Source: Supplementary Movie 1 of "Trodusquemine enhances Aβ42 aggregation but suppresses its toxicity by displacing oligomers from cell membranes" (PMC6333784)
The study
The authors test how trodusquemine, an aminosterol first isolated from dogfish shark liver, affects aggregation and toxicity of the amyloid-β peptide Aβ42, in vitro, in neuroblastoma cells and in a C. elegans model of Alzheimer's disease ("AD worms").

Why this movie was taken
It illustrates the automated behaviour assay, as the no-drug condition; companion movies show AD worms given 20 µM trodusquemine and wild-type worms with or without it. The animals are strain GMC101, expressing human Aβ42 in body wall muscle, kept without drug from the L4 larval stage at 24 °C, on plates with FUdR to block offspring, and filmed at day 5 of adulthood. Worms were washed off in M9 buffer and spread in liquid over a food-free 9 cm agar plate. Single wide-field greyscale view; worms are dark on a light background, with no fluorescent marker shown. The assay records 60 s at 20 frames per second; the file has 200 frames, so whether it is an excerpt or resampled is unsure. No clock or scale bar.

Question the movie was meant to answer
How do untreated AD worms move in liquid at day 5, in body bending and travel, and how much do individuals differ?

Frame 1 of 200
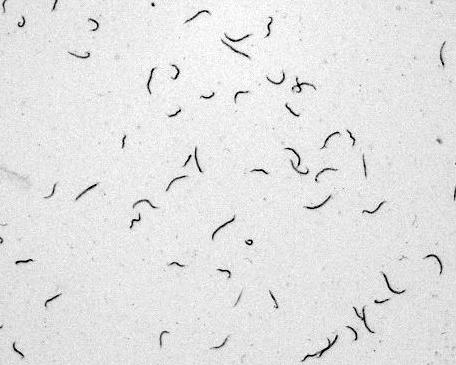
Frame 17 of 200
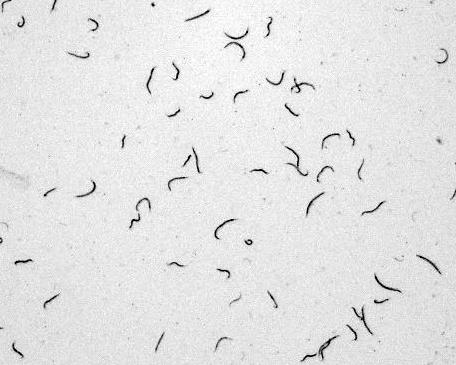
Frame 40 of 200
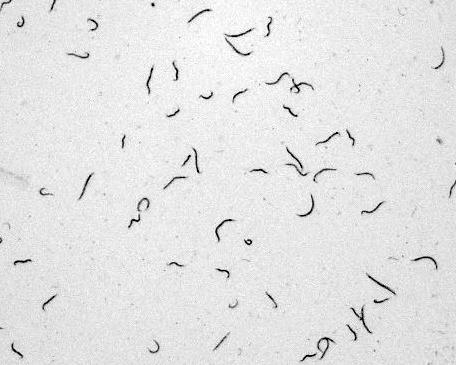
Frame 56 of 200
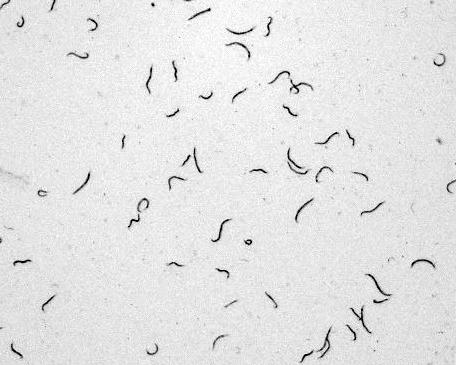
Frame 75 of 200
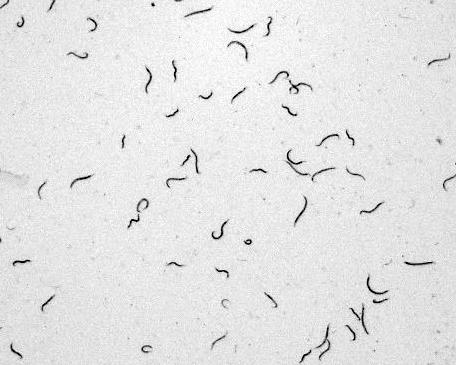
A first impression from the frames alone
A slow but regular rhythm of about 45 to 50 frames in one adult, beside a neighbour beating about every 18. Seen: this worm straightens out of its arch near frames 29, 80, 126 and 171, takes the opposite bend near 46, 91, 134 and 182, and starts arching again near 52, 103, 148 and 194. The intervals are about 45 to 51 frames. Both sides bend fully and the arch is held for some 20 frames in each cycle. The neighbour shares the same liquid at more than twice the rate for most of the movie. Earlier notes described only one hold and a late reversal, as if the worm were erratic. Inference: its oscillator looks intact but slowed, with a long dwell on one side. That differs from the random lapses of other worms and suggests a delayed switch, for example slower build-up of the bending signal that ends a stroke.

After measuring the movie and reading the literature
A slow swimmer keeps a steady, lopsided beat
One untreated Alzheimer's-model worm swims with a complete, repeating body wave about 2.6 times slower than its neighbour's and tilted to one side; the whole-body "hold" is mostly that tilt, though the end that starts the wave does stay somewhat longer on one side, and a few slow swimmers also occur in the treated and wild-type movies.

Tests that could not be run come first: no full 60 s recording, no muscle or calcium signal, and no visible head or vulva. Cause is therefore untested, and everything below concerns one worm over about four cycles.

Worms swim by bending alternately to each side while the bend travels along the body. The first reader picked an untreated Abeta worm that does this slowly beside a fast neighbour, and proposed an intact but delayed oscillator with a long hold on one side.

The slow rhythm is real. The midline was followed in all 200 frames and the bend repeats every 46.8 frames, single cycles 43-50. The neighbour repeats every 18.1 frames until about frame 150. Identities hold: tracking and images show the two apart throughout. The bend travels from right to left with about a fifth of a cycle lag, so the wave is coordinated.

The sides are not equally bent: the range is +2.6 to -1.2 radians, a constant bias on a large oscillation. For the whole body this bias accounts for most of the apparent hold, because around its own midpoint the worm spends 33.5% of the time in each extreme quarter, as a sine does. But a test per half-cycle favours part of the reader's idea. At the end that starts the wave, stays on the arch side last 30, 23 and 27 frames, against 20, 21, 20 and 20 on the other; the neighbour's same third averages 9.6 against 8.7. The trailing third shows the reverse, and some other rhythmic worms, wild type included, are as asymmetric at one end. The return from the arch is faster than its build-up, against sluggish relaxation there. Locking to the neighbour is weak.

Slow repeating beaters are rare but not special to untreated AD worms: 1 of 11 scorable worms here, 1 of 17 in treated AD, 0 of 20 in untreated wild type plus one at the image edge, and 1 of 28 in treated wild type. These counts do not support a rate difference. If playback is 20 frames per second, which is not established, the worm makes about 26 cycles a minute, near the paper's day-5 AD mean of about 30, subject to how the tracker counts bends.

The paper plots means of bend frequency, speed and paralysis; I found no single-worm rhythm or bias in the parts examined. CeleST, the nearest paper opened, reports falling wave rate, rising asymmetry and wide individuality.

Conclusion: a well-measured example of individual slowing with a one-sided posture. 'Intact but slowed' is supported for this worm; 'delayed switch' remains a minority possibility.

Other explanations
1) One-sided delayed switch at the leading end, the reader's idea: about 18%. For: leading-third half-cycles 30, 23, 27 against 20, 21, 20, 20. Against: one animal, 3-4 cycles; trailing third shows the reverse; end-third asymmetries as large occur in other rhythmic worms (45/20 in treated AD, 12/40 in wild type); no direct sign of a switch. 2) Slow muscle relaxation: below 5%; return from the arch is faster than its build-up (25-75% fall 5.4-6.8 frames, rise 8.3-9.2). 3) Weakened GABA inhibition, reported to lower undulation frequency with alternation preserved (PMC7986531): possible cause of the slowing, untested. 4) Identity swap or segmentation artefact: excluded by tracking and images. 5) Pacing by the neighbour: phase-locking index at most 0.41 over five ratios; only about three slow cycles, so weak evidence against. 6) Distorted playback: cannot give two periods in the same frames.

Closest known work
PMC4102393 (CeleST; opened, keyword passages) is nearest. Same: wave rate falls and posture asymmetry rises with adult age, with 'considerable individuality' among genetically alike worms. Differs: wild type and mutants, no Abeta, asymmetry scored as mean curvature and not as dwell. PMC8560089 (opened, passages). Same: bending slower than straightening, explained by threshold switching. Differs: no slow individuals, no one-sided hold in the passages read. PMC7986531 (opened, passages). Same: slow undulation with alternation kept. Differs: GABA mutants. Left as new: only a per-cycle description of one slow worm whose leading end holds longer on one side.

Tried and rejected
Autocorrelation periods for every worm: contaminated by head-tail flips, replaced by peak/trough intervals with flip and edge filters. Main-movie worm (139,329), listed as regular at 58 frames, rejected on viewing its trace: noise on a drift. Main-movie worm (350,324), about 65 frames, has tracking jumps and two peaks; not counted. 'Slow beat is the fast beat stretched' was weakened: shape correlation does not discriminate and body lag differs. 'No dwell at all' was withdrawn after the half-cycle test. 'Leading end' means the end where the wave starts; head, dorsal and ventral were not assigned.

